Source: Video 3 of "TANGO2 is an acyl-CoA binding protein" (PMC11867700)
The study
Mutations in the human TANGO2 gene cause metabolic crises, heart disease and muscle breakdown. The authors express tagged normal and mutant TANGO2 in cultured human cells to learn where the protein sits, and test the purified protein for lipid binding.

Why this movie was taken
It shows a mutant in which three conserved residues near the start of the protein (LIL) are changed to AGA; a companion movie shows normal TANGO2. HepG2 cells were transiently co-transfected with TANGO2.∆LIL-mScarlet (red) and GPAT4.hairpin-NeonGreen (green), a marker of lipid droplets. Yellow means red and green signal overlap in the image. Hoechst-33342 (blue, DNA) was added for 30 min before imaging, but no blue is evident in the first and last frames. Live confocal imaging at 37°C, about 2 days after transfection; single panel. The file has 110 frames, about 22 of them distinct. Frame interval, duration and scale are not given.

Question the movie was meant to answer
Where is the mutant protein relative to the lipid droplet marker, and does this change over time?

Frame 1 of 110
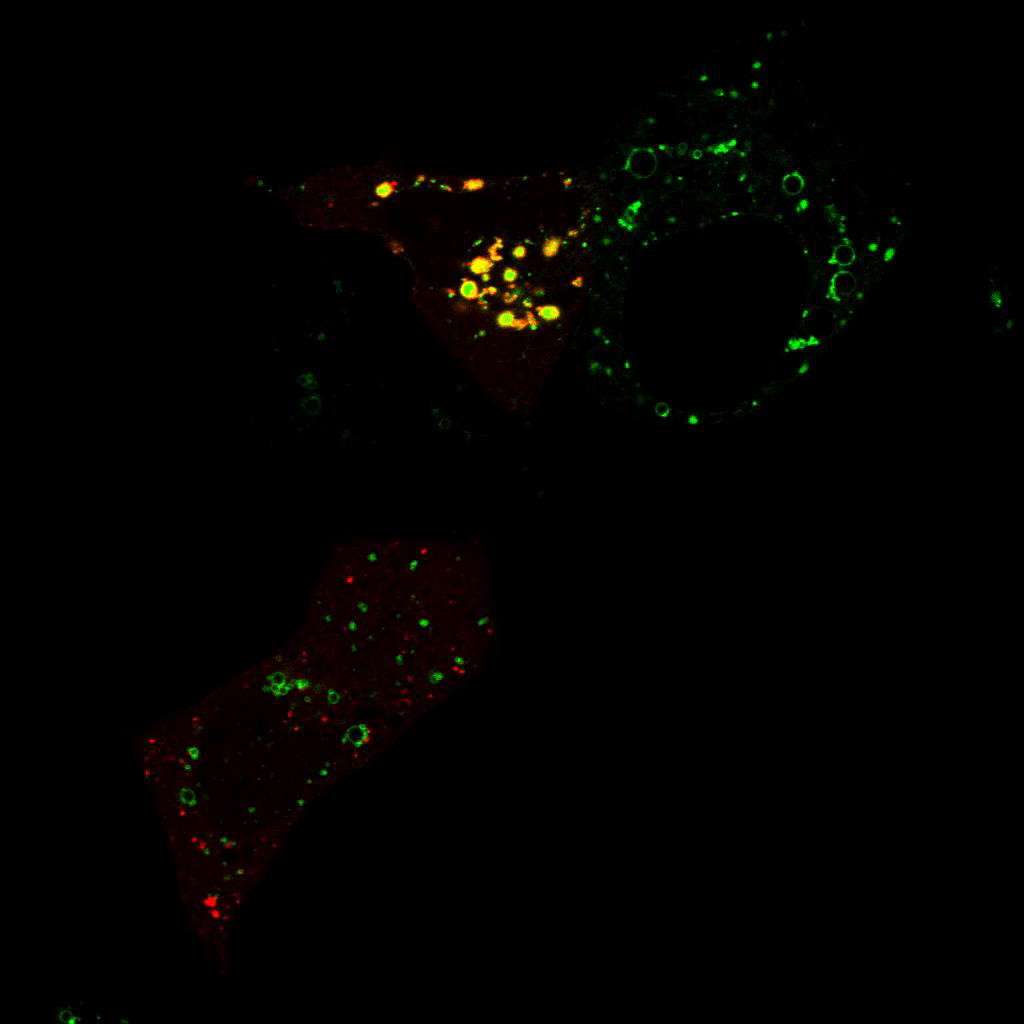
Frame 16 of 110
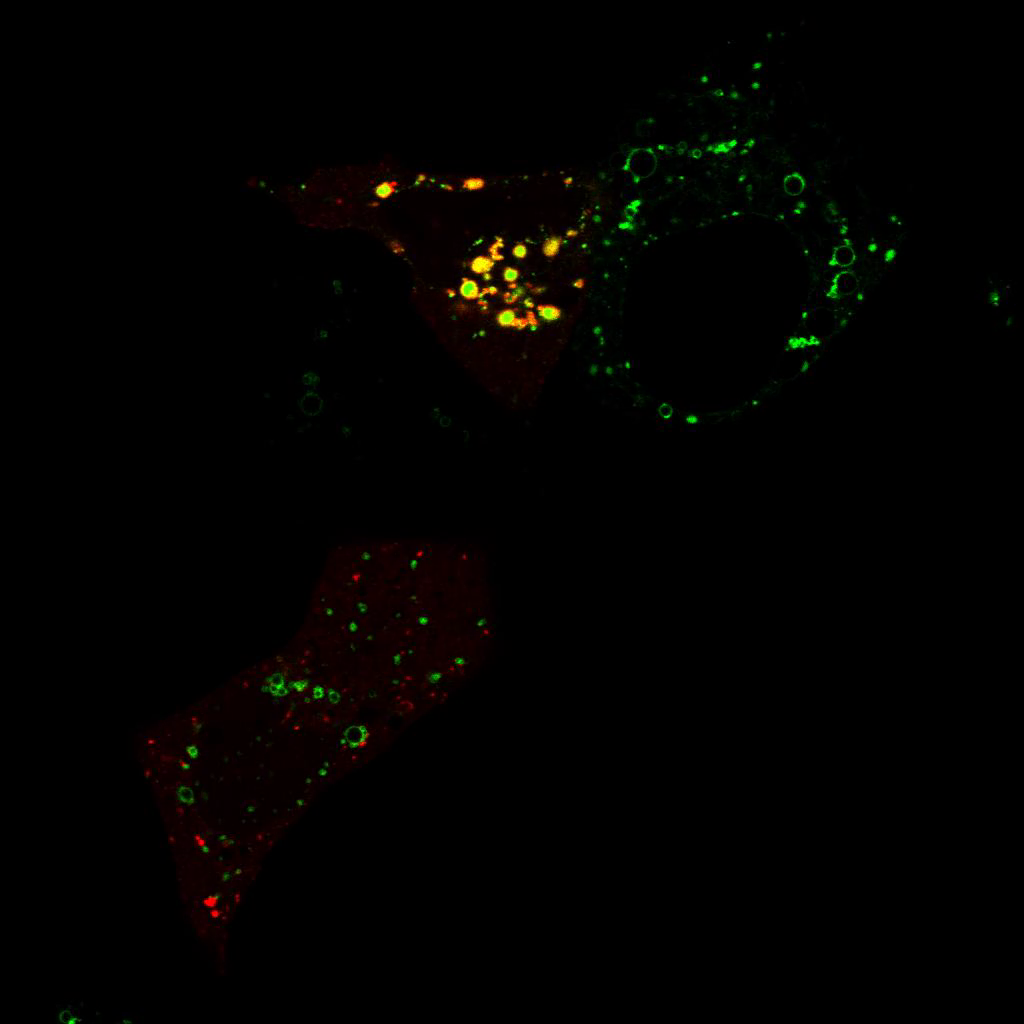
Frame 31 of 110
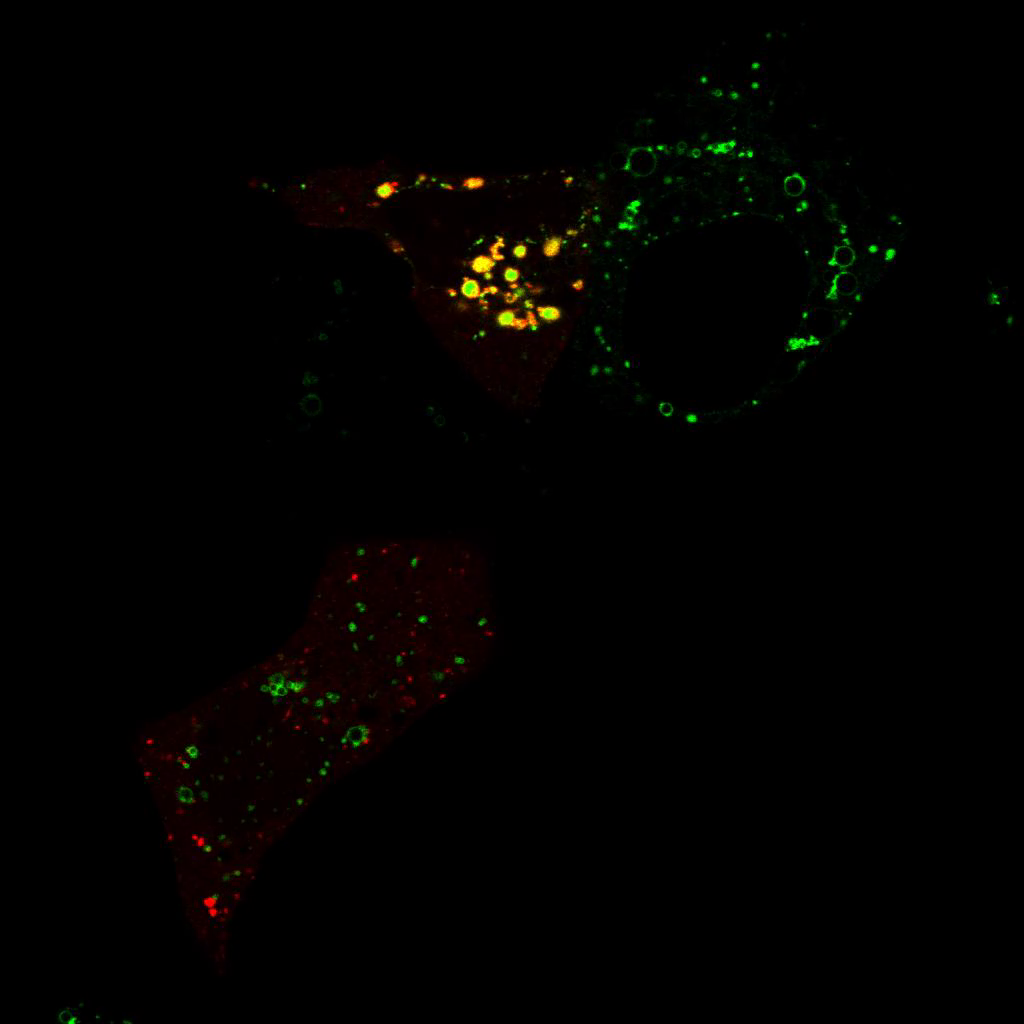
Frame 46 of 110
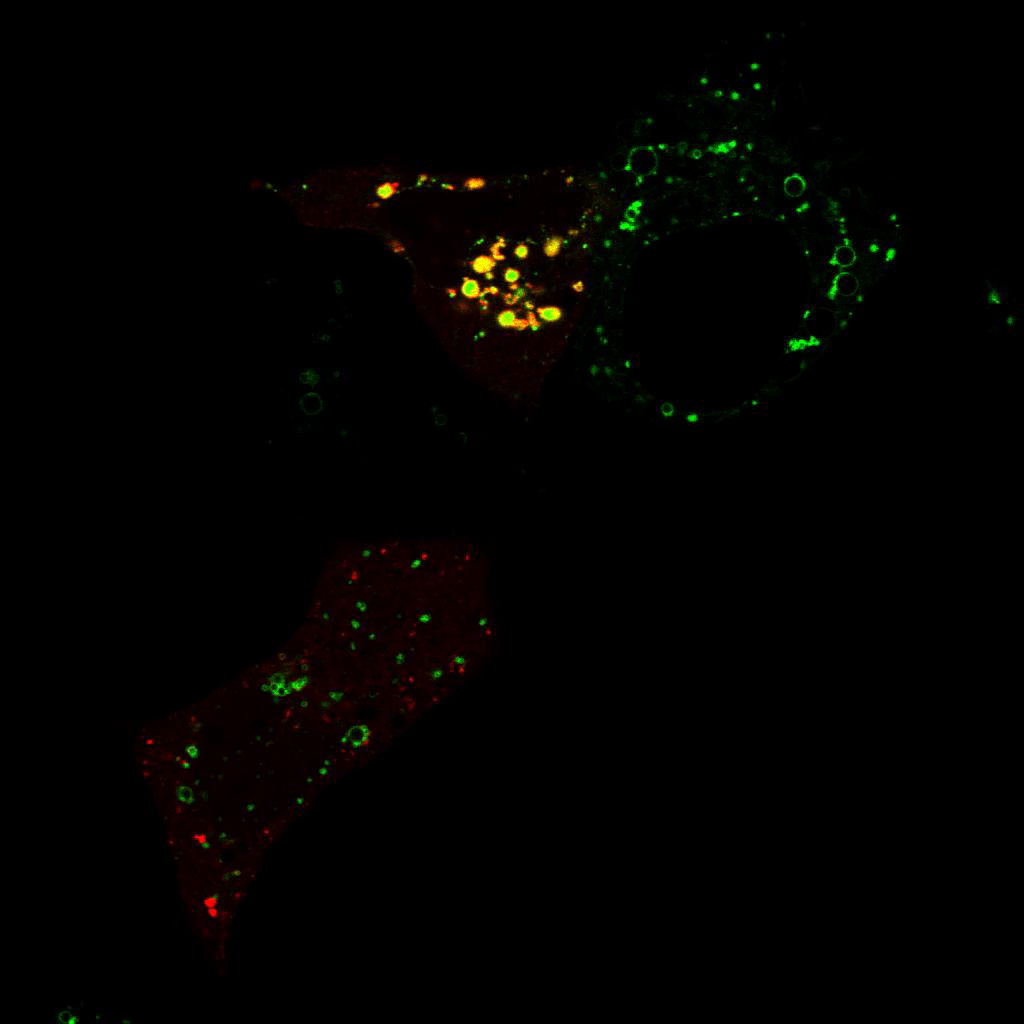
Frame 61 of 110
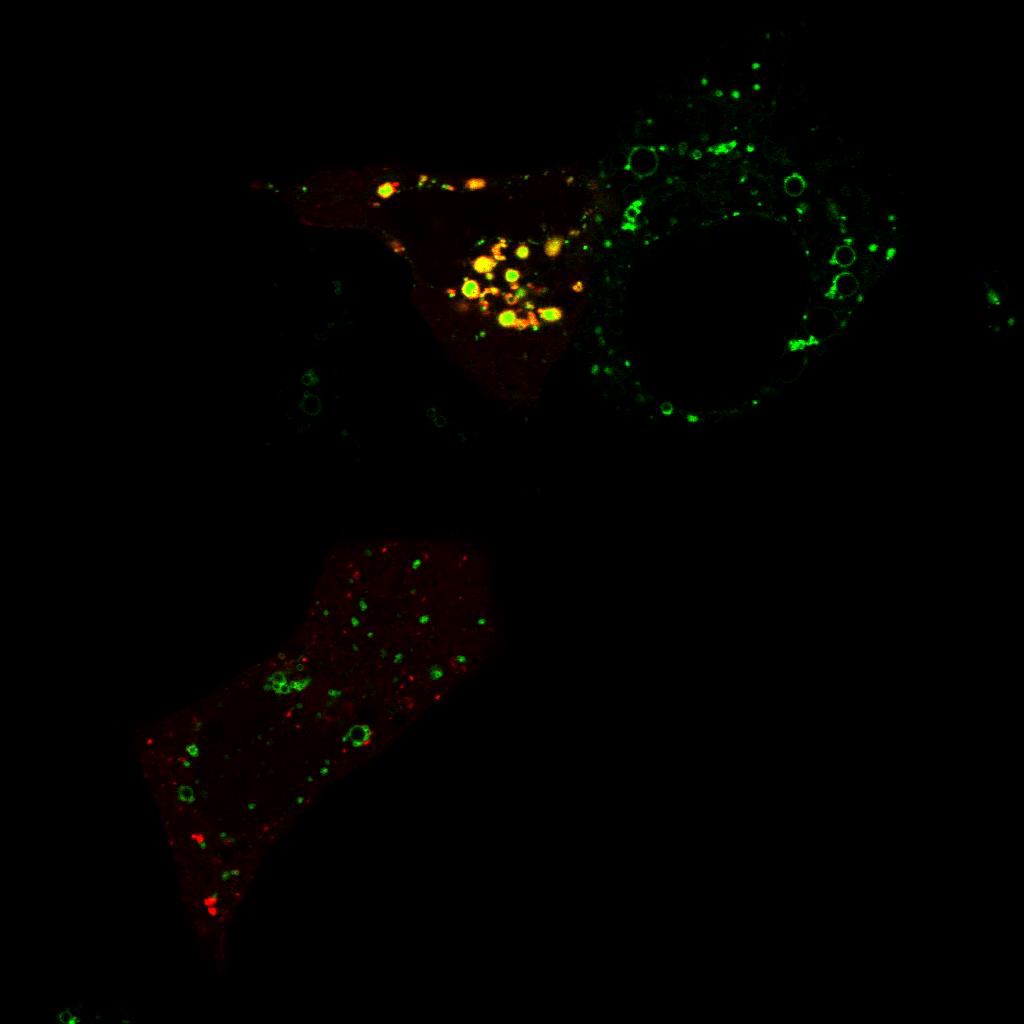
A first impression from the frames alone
The same mutant has two sharply different stable states in two cells of one field. Seen: one cell concentrates the mutant in large marker-positive bodies with a weak diffuse pool. The other has mainly diffuse mutant and small puncta, mostly off droplets. Neither moves toward the other state. Inference: this may be a threshold in expression, marker load, stress or cell health, with the mutant changing from soluble to sequestered. If so, population averages of droplet overlap would mix two behaviours. Only two cells are seen, so this could be individual variation.

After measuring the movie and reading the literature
Mutant protein sits differently in neighbouring cells
In one field, one of two cells making the same mutant protein packs most of it into large bodies shared with a lipid droplet marker, while the other keeps it mostly spread out and in small dots away from the marker; two cells cannot show why.

The observation stands; the interpretation cannot be tested here. In 1 of 2 co-expressing cells, the triangular one, 81-87% of bright mutant signal lies on the droplet marker; in the other, 6-10%, over all 22 distinct images. The direction survives five fixed thresholds, automatic thresholds and comparison with shifted channels. None of 28 red objects in the triangular cell lacks marker; 28 of 34 in the elongated cell nearly do. Single-colour objects exclude bleed-through.

The split is not clean. In the elongated cell 20-41% of marker objects carry some red, and puncta sit slightly nearer to marker than chance. Its diffuse pool is only a little stronger (12 against 10 grey levels).

No test of a threshold is possible with two cells and no onset, and 'stable' means unchanged over a recording of unknown length. The paper's Fig. 2g cell, alone in its source-data field, looks intermediate, which favours a spread over two states.

I favour ordinary expression variation, at 0.45. Seen: the triangular cell has about 1.8 times the red and 4 times the green per area (derived). Large green bodies also occur in a Video 2 cell with almost no red, so visible TANGO2 is not needed to make them. Untested: that expression causes the difference. Against it, small objects matched for green still carry more red in the triangular cell (medians 49-59 against 25-32; 6-10 objects per cell per image), and the green-only round cell mostly keeps rings. Stress, co-aggregation or lysosomal capture therefore remains at 0.30; no DNA or death marker can be seen.

Two of my own readings failed. A red rim around green cores appears as often in a cell nearly without red, and my measure of 'filled' also passed objects in the ring-bearing cell. Both are withdrawn.

The paper states that the mutant is almost entirely in large puncta near droplets and gives one score (r 0.55, M1 0.73, M2 0.83), with no cell number or spread in the passages read. Our overlap values are not directly comparable with it. In the one cell of Fig. 2c, without the GPAT4 construct, large mutant bodies lie mostly beside droplets. What remains new is the measured contrast between two cells, a caution against reading one score as the behaviour of every cell. Nearest opened work is the source paper and its 2023 predecessor on wild-type TANGO2 (PMC10042531). Wide variation after transient transfection is known (PMC8257781, abstract only). Per-cell overlap against both intensities would decide.

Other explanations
(a) Switch-like threshold from soluble to sequestered mutant: 0.12. For: wide gap, no drift in 22 images. Against: 2 cells only; Fig. 2g cell looks intermediate; the elongated cell already holds 34 bright red objects. (b) Stress, poor health, co-aggregation or lysosomal/autophagic bodies in the triangular cell: 0.30. For: compact cell, clustered bodies, low motion (green or red correlation to first image 0.86-0.87 against 0.58-0.60), excess red at matched objects. Against: no blebbing or change seen; low motion also fits large bodies. No DNA or death marker is visible, so not tested. (c) Different focal plane or optical overlap: 0.05; rings in the elongated cell are in focus. (d) Bleed-through, saturation or display: 0.03; single-colour objects in the same frame. Remaining 0.05: other.

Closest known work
Nearest opened: PMC11867700, same construct and movie, mutant overlap with droplets given as one score. Left as new: the two-cell contrast and its size. PMC10042531 (passages opened): wild-type TANGO2 in HepG2, mitochondria with droplet contacts; no mutant. PMC8457837 (passages opened): non-imported mitochondrial proteins form cytosolic deposits and co-aggregate in yeast and worm; no droplet marker or cell split. Not opened, abstracts only: PMC8257781, wide copy-number spread after transient transfection, a general cause; PMC4237408, mutant VAPB inclusions of restructured ER; PMC7938800, conditional droplet or mitochondrial targeting of a splice form.

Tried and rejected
Red rim around green core, claimed in my first draft: withdrawn. Rim red exceeds core red in only 5 of 10, 6 of 9 and 7 of 11 large bodies, and in 14 of 15 bodies of a cell with almost no red, so it is within what compression gives. Core-over-rim green as a measure of 'filled': failed its control, since it also passes 3 of 3 large objects in the round cell that shows mostly rings; 'solid' now rests on sight. Marker load per object as sole cause: came out against. Comparison of our M1 with the published M1: not like for like; thresholds differ and our wild-type values span 0.02-0.63 against 0.35 published. Bleed-through, chance overlap, thresholds and drift in class: tested and rejected. Health test: no usable blue.

